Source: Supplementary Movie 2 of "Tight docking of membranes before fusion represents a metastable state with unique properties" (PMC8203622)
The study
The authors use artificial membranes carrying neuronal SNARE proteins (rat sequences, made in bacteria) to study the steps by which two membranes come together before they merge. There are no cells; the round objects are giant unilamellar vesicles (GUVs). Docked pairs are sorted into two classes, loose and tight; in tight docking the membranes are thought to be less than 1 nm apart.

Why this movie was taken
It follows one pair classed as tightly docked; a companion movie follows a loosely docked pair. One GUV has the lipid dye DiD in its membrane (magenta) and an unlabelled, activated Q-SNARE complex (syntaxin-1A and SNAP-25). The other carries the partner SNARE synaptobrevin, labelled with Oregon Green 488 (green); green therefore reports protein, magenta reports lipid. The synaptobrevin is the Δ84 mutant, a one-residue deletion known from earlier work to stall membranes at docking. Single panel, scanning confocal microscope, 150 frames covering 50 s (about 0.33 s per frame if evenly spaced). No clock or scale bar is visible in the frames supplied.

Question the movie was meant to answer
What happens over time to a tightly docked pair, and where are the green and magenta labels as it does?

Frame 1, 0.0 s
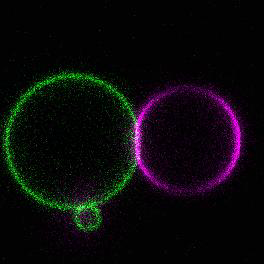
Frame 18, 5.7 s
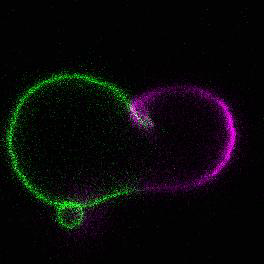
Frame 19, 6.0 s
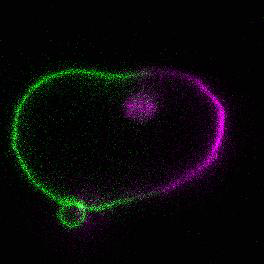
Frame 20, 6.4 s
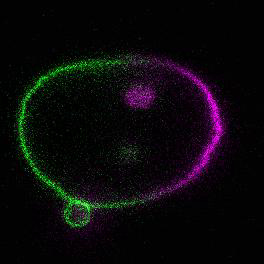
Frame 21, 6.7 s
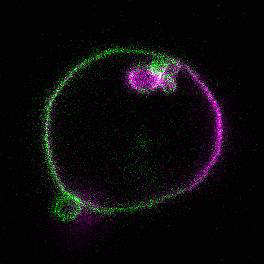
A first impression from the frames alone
Synaptobrevin signal is low, not enriched, in the tight contact the SNAREs are supposed to hold. Seen: through the docked period the patch shows strong DiD and sparse synaptobrevin signal, weaker than the free wall of the same vesicle (earlier notes put the lower part about a third down). The patch neither grows nor fills. Known: SNARE pairing in trans is expected to gather partners at a contact. Inference: a sub-nanometre gap leaves little room for SNARE bundles or the label, so the tight state may exclude the proteins that made it and be kept by bilayer-bilayer contact with SNAREs pushed to the edge. Alternatives: Oregon Green quenching near the partner complex, dye orientation, or blur at a short patch.

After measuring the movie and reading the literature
Fusion protein depleted where two membranes touch tightly
In the one tightly docked vesicle pair filmed, the labelled fusion protein is roughly a quarter to a half dimmer at the contact than elsewhere on the same vesicle, and the source paper reports this depletion and uses it to define tight docking.

What could not be tested comes first. No lifetime, second label site, labelled acceptor or gap measurement exists in these files, so the cause of the dim contact is inferred. The one prediction of the 'pushed to the edge' idea that could be tested, a bright rim, came out negative: rim membrane exceeds farther wall in only 3 of 17 frames.

What is seen is one pair touching along a flat patch for 17 frames before opening. Synaptobrevin in the patch is below the neighbouring free wall in 17 of 17 frames, and below all 14 same-width free-wall windows in 17 of 17, or 15 of 17 when background is taken only outside the vesicle. The loss ranges from 18% to 47%, depending on reference wall, background and bleed correction. The opposite wall has the same orientation and is the brightest part of the vesicle, so dye orientation is not the cause. The dip is steady, and deeper in the lower half, where less out-of-focus haze lies alongside.

The loosely docked companion starts with the opposite: its contact is 1.9 times its free wall, in a single repeated image. After hemifusion that contact is dim in frames 8-12, with a bright edge spot later lifting the average. Hemifusion is therefore a fair rival here. The lipid dye argues against it: the contact carries about the dye expected of two whole bilayers, and the roughly 7% DiD-like signal in the synaptobrevin vesicle does not rise before opening, though its origin is unresolved.

The best reading is partial exclusion of synaptobrevin from a very narrow gap. Quenching is less likely, because the loose contact faces the same partner and dye yet is bright, but transfer to dye across a narrower gap is not excluded. Nothing here shows what holds the membranes together.

None of it is new. The paper's abstract, Results and Discussion state that tight contacts lack protein. Fig. 1c plots it, and Fig. 2b is this movie. The Methods sort pairs as tight because this signal is decreased or absent, so selection guaranteed the dip. The line scans in Figs 1c, 2d and 2e already show that some signal remains, although the Discussion says 'free of proteins'. The nearest other work opened is the earlier study with the same mutant and cryo-tomography of proteins excluded at close membrane separation. The finding is real, ordinary for this paper, and scores low.

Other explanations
1) Oregon Green quenching or energy transfer, about 12% as the main cause, untested. For: label at residue 28 reports assembly by FRET in earlier work, but with Texas Red on SNAP-25; here the acceptor complex is unlabelled. Transfer to DiD across a narrow gap is not excluded. Against: the loose contact faces the same acceptor and dye and is 1.9 times brighter, though its gap is wider. 2) Hemifusion diaphragm, about 5%. For: Movie 1's hemifused contact is also dim in frames 8-12 (0.41-0.49), and the synaptobrevin vesicle here carries about 7% DiD-like signal before opening (bootstrap 6-8%), origin unresolved (trace transfer or display bleed). Against: contact dye is 1.11, close to two whole bilayers; the 7% shows no rise across frames 1-16, whereas Movie 1 jumps from 32 to over 500. Contrary detail: in Movie 1 frames 13-22 the hemifused contact averages 0.98-1.53 because of a bright spot at its lower edge, so its depletion is not uniform. 3) Dye orientation: rejected, opposite wall brighter. 4) Blur, bleed, haze: they add signal to the contact, so they would hide a dip rather than make one. 5) Saturation or codec: few saturated pixels and the opposite wall is unsaturated; raw data unavailable.

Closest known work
PMC8203622 (source, opened): same finding, same explanation. PMC5986196 (Yavuz 2018, opened by passages): same mutant and label site; tight docking survives SNARE disassembly by NSF; extended tight contact by cryo-EM; no giant-vesicle protein map in the passages read. PMC7711843 (opened by passages): cryo-tomography of small-to-giant vesicle junctions; proteins move outward in rings and are excluded below about 3 nm; different protein mix. PMC5374201 (opened by passages): SNARE giant-vesicle hemifusion, cites protein-free hemifusion diaphragms. PMC6013450 (opened by passages): the giant-vesicle method, same mutant as non-fusing control. Left as new: nothing beyond a number for this pair.

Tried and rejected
Free-wall sham windows (none as low with two-sided background; outside-only background fails in 2 of 17 frames). Opposite-wall orientation control (no dip). Bleed correction (dip deepens). Time trend (none). Bright rim (not found). Hemifusion test by dye in the synaptobrevin vesicle: steady 7% DiD-like signal, not developed further. Searches for vertex-ring and size-segregation precedents gave nothing closer.

